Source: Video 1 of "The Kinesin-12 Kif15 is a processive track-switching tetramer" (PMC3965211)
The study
The authors purify full-length human Kif15 (hKif15), a motor protein implicated in spindle mechanics, and its microtubule-targeting factor hTpx2 from insect cells. They study how they behave on microtubules in vitro, using biochemistry, single-molecule TIRF microscopy and a laser trap.

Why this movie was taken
It is part of the single-molecule TIRF work on hKif15 where microtubules cross. There are no cells: stabilised (GMP-CPP) microtubules are fixed to a coverslip, and nanomolar hKif15-eGFP is added with ATP at 25°C. The caption mentions no hTpx2. Cyan is hKif15-eGFP; yellow is microtubules. By the methods, microtubules were imaged only before and after the time-lapse, so yellow is probably a still image. A cyan arrowhead marks the motor to follow. The labels "TRACE: A" and "TRACE: B" probably match lettered traces in the authors' kymographs. Single panel, 2 frames per second, printed clock 0.5 to 180.0 s. Scale bar 5 µm.

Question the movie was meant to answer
How does a single hKif15 motor behave over time on a network of crossing microtubules, including at an intersection?

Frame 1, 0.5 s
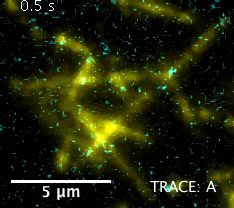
Kif15 is a kinesin-12 that uses ATP hydrolysis to step along microtubules, and in other work it walks toward plus ends and helps keep the two spindle poles apart. Spindle microtubules cross at many angles, so a motor there repeatedly meets other tracks. This assay reduces that setting to eGFP-tagged motors, ATP and a fixed microtubule network. GMP-CPP prevents the tracks from growing or shrinking appreciably, so a motor's displacement should reflect its own stepping or diffusion. At a crossing, the motor could pass, pause, detach or switch tracks. Switching would be easiest to explain if it can contact two microtubules at once. Polarity is unmarked, so a motor's direction cannot yet be assigned to plus or minus ends.

Kif15 is already on the lattice at this first time point. A strong eGFP signal sits where microtubules meet at the right-hand junction, and others lie at the bend and crossing on the left and along the dense lower cluster. Crossings may hold motors longer, or may simply offer more lattice to bind. Some spots lie off any visible microtubule, probably motor stuck to glass, while the fine speckle is largely camera noise. One frame cannot separate walking motors from stationary ones, or single motors from aggregates.

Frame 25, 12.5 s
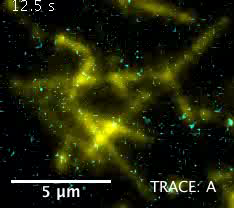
Kif15 occupancy on the network is turning over within seconds, and one motor may already be walking. The strong signal at the right-hand junction lasts until about 6 s, returns at 8.0–9.5 s, and is gone by 12.5 s, so this crossing held motor only temporarily. Motors at the bend and crossing on the left are also largely lost. Detachment, stepping away or eGFP bleaching could each explain this, and compression may hide weak single molecules.

On the diagonal microtubule running into the dense cluster, Kif15 appears at about 9 s and shifts roughly 0.5 µm toward the cluster's upper notch by 11.5 s, about 0.2 µm/s. It is visible in successive frames, which favours stepping, though so short a run could also be diffusion. Brief sightings on the horizontal microtubule about 0.6 µm from the junction at 6.5 s and 1.4 µm away at 12.5 s have no track joining them, so separate bindings are more likely.

Kif15 is near the end of the lower right branch from the first frame and keeps reappearing there, through dwelling or rebinding near that end. Nothing here yet demonstrates track switching.

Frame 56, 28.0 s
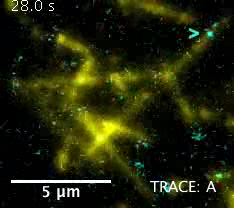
A Kif15 motor has landed on the upper right microtubule and has already begun walking inward, toward the right-hand junction. Its stretch of lattice is empty at 26.5 s and carries a full-strength signal at 27.0 s, about 3.3 µm from the junction and near the microtubule's outer end, with the authors' arrowhead on it from that same frame. Appearing so suddenly, with nothing approaching along the track, it most likely bound from solution. By 28.0 s it is about 3 µm from the junction, roughly 0.33 µm closer in 1 s. One second of movement cannot yet separate stepping from diffusion.

Elsewhere, dwell times differ widely. Kif15 in the middle of the dense cluster is present in most frames from 13.5 s on with little net movement, and motor near the tip of the lower right branch persists until about 26.5 s, while the right-hand junction regains it only for an instant at 23.0 s. On the bent microtubule, signal at the free end until 17.5 s overlaps in time with signal about 1 µm along it at 15–20 s, so two bindings are more likely than one moving motor. No track switching is visible yet.

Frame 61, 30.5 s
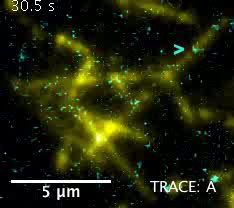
The followed Kif15 motor is now travelling steadily along the upper right microtubule toward the right-hand junction. It covers about 1 µm between 28.0 and 30.0 s in four similar advances of 0.25–0.3 µm, about 0.5 µm/s, then barely moves by 30.5 s, still nearly 2 µm short of the crossing. Such regular one-way progress fits processive, ATP-driven stepping better than diffusion, though the run is short. If this is plus-end-directed stepping, the microtubule's plus end lies toward the junction. The halt may be a brief pause, but one frame interval is little evidence.

Elsewhere, Kif15 appears by 29.0 s on the diagonal microtubule that leads from the junction toward the dense cluster, and stays with little net movement, so not every bound motor is walking. The followed motor has not yet met a crossing.

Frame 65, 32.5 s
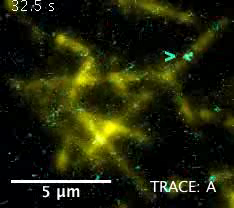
The followed Kif15 motor is still walking toward the right-hand junction, so its halt at 30.5 s was at most a momentary pause. It moves about 0.5 µm closer over 2 s, leaving roughly 1.4 µm to go. Its average of about 0.25–0.3 µm/s is half that of the first burst. Kif15 therefore seems to move at uneven speed, perhaps because its two heads coordinate imperfectly or it enters brief weakly bound states. Position error on so faint a spot adds to the unevenness. Progress with no clear reversal still favours ATP-driven stepping over diffusion.

A second Kif15 signal sits near the outer end of the same microtubule with little net movement, so motors on one track can behave differently. The motor on the diagonal beyond the junction has faded by 31.5 s without walking away, through detachment or bleaching. A spot on the lower right branch at 32.0 s is already weak by 32.5 s, probably a brief binding. The followed motor has yet to reach the crossing.

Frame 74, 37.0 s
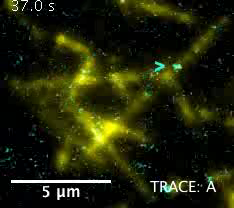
The followed Kif15 motor is still walking toward the right-hand junction, moving about 0.7 µm closer in 4.5 s and leaving roughly 0.7 µm to go. It averages about 0.16 µm/s, below the first burst of about 0.5 µm/s, with advances separated by near-stalls, as around 34.0–34.5 s. There is no clear reversal in about 2.6 µm and 10 s since it landed, so processive, ATP-driven stepping looks more secure, and diffusion is increasingly unlikely. Such persistence means at least one head stays attached while the other steps. The slowing could be ordinary variation in stepping or a lattice obstacle; drag from a second microtubule is unlikely while the crossing is still this far away.

The motor near this microtubule's outer end has faded to near background without visibly walking inward, through detachment or bleaching. Another Kif15 signal appears at 36.5 s on the diagonal microtubule about 1.3 µm beyond the junction and persists at 37.0 s, probably a new binding. The followed motor has not reached the crossing.

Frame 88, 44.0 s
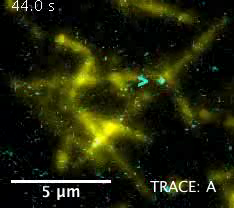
The followed Kif15 motor has reached the right-hand junction and is working through it without letting go. It moves about 1 µm in 7 s, roughly 0.15 µm/s, with no clear reversal. It gets to the crossing at about 40.5 s and sits some 0.3 µm past it at 44.0 s, so another microtubule in its path neither knocked it off nor stopped it outright. Advances run near 0.2 µm/s up to 41.5 s, then shrink to almost nothing after 43.0 s. A second microtubule may now be engaging the motor or obstructing it, but it has stalled briefly on open lattice too.

The motor's heading is still close to its original line, which suggests passage straight across toward the lower left. The horizontal microtubule is too near to resolve, so switching remains open.

Kif15 on that diagonal ahead has faded by 39.5 s. Signal near the end of the lower right branch reappears from 38.0 s and lingers weakly at the tip, through end-dwelling or repeated binding.

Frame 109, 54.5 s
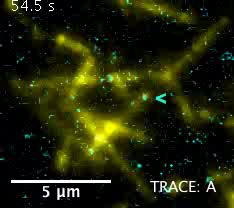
The followed Kif15 motor has crossed the right-hand junction and stayed on its original line, so passage, not switching, is now the best reading of this encounter. It ends about 1.5 µm past the crossing on the diagonal toward the dense lower cluster, well clear of the horizontal microtubule. The diagonal is probably the same microtubule continuing, with its plus end farther along if this is plus-end-directed stepping.

Kif15 nearly stalls until 47.5 s, then speeds up to about 0.3 µm/s between 49.5 and 51.0 s, and slows to near rest again by 54.5 s. The first stall could be a head briefly engaging the crossing microtubule, but the second comes on apparently open lattice, so pausing need not require a crossing. The motor has now travelled roughly 4.5 µm in 26.5 s without letting go.

Another Kif15 signal creeps about 0.6 µm outward below the dense cluster, probably slow stepping, while signal on the horizontal microtubule from 51.0 s shows no clear directed movement.

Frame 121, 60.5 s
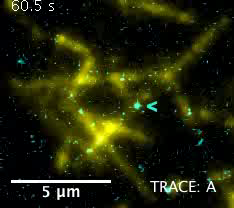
The followed Kif15 motor has resumed its slow walk toward the dense lower cluster, so its near rest at 54.5 s was another pause and not an end to the run. It advances about 0.55 µm in 6 s, roughly 0.1 µm/s, with small moves separated by near-stalls and no clear reversal. It is now about 2 µm past the junction on the same line, which strengthens passage over switching. Slow progress this far beyond the crossing suggests pausing belongs partly to the motor's own stepping or to lattice defects.

Its eGFP signal spreads and weakens at 56.5 s, then becomes compact and strong by 59.5 s. Fluctuating height in the TIRF field or compression could explain this; a second motor joining is possible but unproven.

The Kif15 that crept outward at the cluster's lower-left edge has stopped at the tip of the visible lattice and stays there. This fits a slow walker that has run out of track and dwells at the microtubule's end; in other work Kif15 accumulates at plus ends in vitro [PMC5405935], though polarity is unmarked here. Signal on the lower right branch at 60.5 s is probably a new binding.

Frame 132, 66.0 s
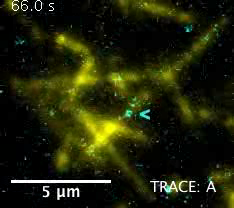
The followed Kif15 motor keeps walking toward the dense lower cluster, covering about 0.6 µm in 5.5 s, roughly 0.11 µm/s. It advances fairly evenly at 0.15–0.2 µm/s until 63.5 s, makes no clear progress until 65.0 s, then moves on. The slight backward shift near 65.0 s is within position error, so it is not good evidence of reversal. The motor is now about 2.7 µm past the junction, still on its original line, with about 5.7 µm travelled in 38 s. Such a long run means that detachment is rare compared with stepping, even when the motor pauses. The next crossing region lies about 1 µm ahead.

A second Kif15 signal appears about 0.5 µm behind it at 65.0 s and remains at 66.0 s, probably a new motor landing on the same track, though compression may distort it. Kif15 also rebinds near the outer end of the upper right microtubule by 65.0 s, while the lower right branch has lost its signal, so turnover continues.

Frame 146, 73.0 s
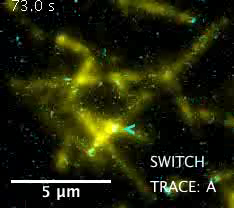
The followed Kif15 motor has walked into the upper edge of the dense lower cluster, a second meeting of microtubules, and the authors now mark a switch. It covers about 0.65 µm by 68.5 s, near 0.26 µm/s, then only about 0.4 µm over the next 4.5 s as its path meets the cluster and the short branch leaving it. This slowing would fit a motor contacting two microtubules before transferring, through either its motor heads or another microtubule-binding region, but it has also slowed on open lattice. The frames do not yet show it leaving along a new track, so for now the switch rests on the authors' label. It remains bound after roughly 6.7 µm and 45 s.

The signal trailing it at 66.0 s is gone by 67.0 s, so that was a brief binding or compression, not a following motor. Other Kif15 signal dwells at the upper microtubule's tip from 67.0 s and at the cluster's lower-left edge from about 70 s, without clear directed movement.

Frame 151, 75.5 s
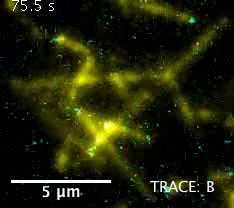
The followed Kif15 motor is turning off its original line inside the dense cluster without letting go, the first support in the frames for a switch beyond the authors' label. Its signal stays visible in every frame and shifts about 0.4 µm between 73.0 and 75.5 s, sideways from the arriving diagonal into the cluster's upper notch, toward the left arm. The switch label lasts until 75.0 s, and "Trace A" gives way to "Trace B" at 74.5 s, so Trace B is probably this same motor's path on its second microtubule. Staying on the first microtubule would have carried it straight on through the cluster.

The motor probably holds the old track while other heads, or another microtubule-binding region, catch the new one. Overlapping microtubules hide the exact handover, and so small a shift needs a longer outgoing run to confirm it. A mark on the root of the side branch at 74.0 s is a compression remnant of the arrowhead just removed there, not motor.

Elsewhere, Kif15 dwells at the bent microtubule's free end from 74.0 s and at the crossing of the horizontal microtubule with the short stub, while signal near the diagonal at 75.0 s vanishes within one frame, probably a brief encounter.

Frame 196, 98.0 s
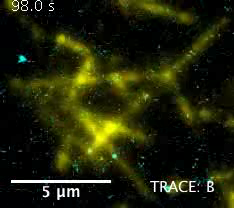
The followed Kif15 motor has left its original line and walks away from the junction along a different microtubule, which makes the switch much more secure. It lingers in the cluster's upper notch until about 80 s, with the authors' arrowhead back on it from 77.0 s. It then moves along the left arm, reaching that arm's outer end by about 87 s and the faint microtubules beyond by 92.5 s. It covers roughly 2.4 µm between 79.5 and 92.5 s, about 0.19 µm/s, close to its pace before the switch. Its new path turns about 70° from the old one, so one straight microtubule cannot explain it. The pause in the notch fits a motor engaged with both tracks, but overlap hides the handover.

The signal weakens after 88 s and the arrowhead ends at 92.5 s. Weak signals slightly farther on until 96.0 s may be the same motor, but detachment or bleaching cannot be excluded. The strong signal at 98.0 s lies off any visible microtubule.

A second Kif15 walks outward along the lower right branch, about 1.1 µm between 78 and 86.5 s (0.13 µm/s), then lingers near its end. Kif15 also persists at the crossing of the horizontal microtubule with the short stub; from 87 s one motor appears to leave it toward the left crossing while another stays. Kif15 at the cluster's lower-left edge lasts until about 91 s.

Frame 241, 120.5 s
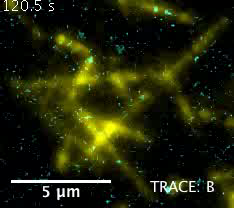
A Kif15 motor is walking along the bent microtubule on the left, from near the left-hand crossing toward the bend. Signal sits just above the crossing at 107–110 s, then moves about 0.7 µm by 114.0 s, roughly 0.2 µm/s, and settles at the bend, where it remains at 120.5 s. It is visible through successive frames and its pace matches the first motor's, so ATP-driven stepping is the best reading. Its halt at the bend could mark a lattice defect or the meeting of two microtubules. Another Kif15 sits midway between the bend and the free end from about 114.5 s, with no clear net movement, so this microtubule carries at least two motors.

No arrowhead marks these motors, and the "Trace B" label is probably left over from the first motor's second path. That motor is not seen clearly again: weak signal on the faint microtubules farther along its line at 99.5–101.5 s could be it or a new binding.

Kif15 at the crossing of the horizontal microtubule with the short stub is lost at about 106 s. It had been seen there, with brief gaps, for over 30 s, through one long pause or successive bindings. Two signals on the separate upper microtubule at 120.5 s are probably fresh landings.

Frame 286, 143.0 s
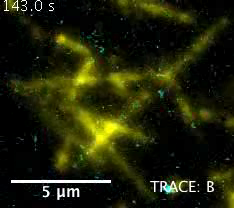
Kif15 stays at and around the bend of the left microtubule instead of walking on. Signal there wanders by a few tenths of a micrometre, with brief appearances up to about 0.6 µm toward the free end at 127–131 s, and is lost by 139.5 s. One motor that had run into a defect or a meeting of two microtubules, diffusing while weakly bound, would look like this; so would several bindings in turn. A strong signal between the bend and the free end at 136–139 s is probably another landing.

Kif15 also dwells at two crossings without switching. A strong signal appears at 133.0 s about 0.5 µm down the lower right branch from the right-hand junction, holds still for 3 s and is gone by 136.5 s. A signal on that branch's outer part at 136.5 s lies more than 1.5 µm away one frame later, too far for stepping, so it is probably a separate binding. Where the horizontal microtubule meets the short stub, Kif15 is present at 131.0–138.5 s. Signal at the stub's far end at 124.5 s has no track joining it to this, so separate landings are likely.

Both motors on the separate upper microtubule are gone by 121.5 s, another brief encounter.

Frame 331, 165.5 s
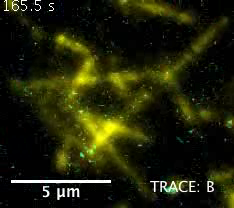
Kif15 is walking slowly outward on the long microtubule leaving the cluster's lower side. It shifts about 0.6 µm between 151 and 163 s, roughly 0.05 µm/s, with no clear reversal, and is gone by 165.5 s. The steady progress over 12 s favours slow stepping over chance displacement, although it is at least three times slower than the first motor's average. A motor with hindered heads, a damaged lattice or partial sticking to glass could each slow it.

Kif15 also reoccupies the right-hand junction, from 150.5 s to about 161 s with short gaps. This could be one paused motor or repeated binding where two lattices are within reach. Nothing clearly leaves along another track, so this is not evidence of switching.

The cluster's lower-left edge regains Kif15 at about 143.5–147.5 s and again near 165.5 s, when two signals lie about 0.5 µm apart. Rebinding at a favoured site is likely, perhaps the end of that microtubule.

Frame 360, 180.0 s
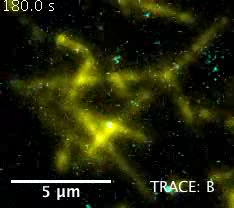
Kif15 is still binding, moving and releasing at the end of the movie, with no second switch visible. At the last moment a motor is travelling through the dense cluster's upper notch. It appears on the inner part of the left arm at 178.0 s and moves about 0.5 µm inward by 180.0 s, roughly 0.24 µm/s, in consecutive frames. It covers part of the stretch where the first motor switched, but in the opposite direction. Microtubules of opposite polarity bundled there would explain this if both motors step toward plus ends; a short diffusive or minus-end-directed excursion would also fit.

Signal at the right-hand junction returns strongly at 168.0 s and then only weakly. Faint signal along the horizontal microtubule at about 172 s could be a departing motor, but separate landings fit as well. The cluster's lower-left edge carries Kif15 intermittently until about 172.5 s.

Two off-track sites, above the horizontal microtubule and beside the upper right one, carry signal repeatedly, probably from motor adsorbed to glass. The first motor remains the clearest evidence: it passed straight through one intersection and switched at another, consistent with Kif15 contacting two microtubules at once.

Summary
Kif15 uses ATP to step along stabilised microtubules, which cannot grow or shrink appreciably, so its displacement reflects the motor itself. Many Kif15 signals last only seconds, but others hold a site for tens of seconds. One motor landed on the upper right microtubule at 27.0 s, probably from solution, and walked inward with pauses but no clear reversal. It reached the right-hand junction at about 40.5 s, slowed, and continued on its original line, about 2 µm beyond by 60.5 s. By 73.0 s it had entered the dense cluster. There it turned about 70° without its signal being lost, lingered in the upper notch until about 80 s, and walked out along the left arm at about 0.19 µm/s. The authors' Trace A and Trace B are probably its paths on the first and second microtubules. It covered about 10 µm in 65 s, averaging 0.16 µm/s, and was last marked at 92.5 s. Other motors also walked, including on the lower right branch (78.0–86.5 s) and the bent microtubule (110.5–114.0 s), without a convincing switch. Bound heads probably keep the motor attached while others step, or catch a second microtubule.

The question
A single Kif15 walks persistently, pauses, and can either pass an intersection or switch tracks there. The movie answers this fairly well for one motor. Passage is clear: it approaches at 32.5 s, crosses at about 40.5–44.0 s, and at 60.5 s lies well beyond, still on line. Switching is well supported: the authors mark it at 73.0 s, the motor remains visible through the turn at 73.0–77.0 s, and it moves away along the new line until 92.5 s. Overlapping microtubules still hide the handover itself. One motor cannot give the odds of each outcome. Unmarked polarity leaves the direction of stepping unproven, and by its caption a polarity-marked movie of the same study shows a switched motor moving toward the minus end before turning toward the plus end.

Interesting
1. Kif15 met two intersections with different outcomes. Crossing angle, height or polarity may decide whether a second microtubule is caught, or the choice may be random. The difference is fairly secure, its cause unknown. Many encounters on polarity-marked crossings of measured angle and height would test this.

2. Kif15 paused on open lattice as well as at the junction, and the followed motor's speed ranged from near zero to about 0.5 µm/s, fastest just after landing. Another motor crept at about 0.05 µm/s (151–163 s). This could reflect internal gating of the heads, lattice defects or a weakly bound state. I am moderately sure of the pauses, less of exact speeds. Brighter dyes and ATP titration would help; pauses recurring at the same sites would implicate the lattice.

3. Kif15 dwelt long at particular places. One signal crept to the cluster's lower-left edge at about 42–52 s, and that edge then held Kif15 for much of the time until about 91 s. The crossing of the horizontal microtubule with the short stub held it, with gaps, from about 72.5 to 106 s. The first may be a microtubule end, since Kif15 accumulates at plus ends in vitro in other work [PMC5405935]; the second may reflect contact with two lattices. The dwells are likely real, but one lasting motor and several successive ones look alike, and glass adsorption is possible. Polarity marking, dwell-time maps and microtubule-free controls would separate these.

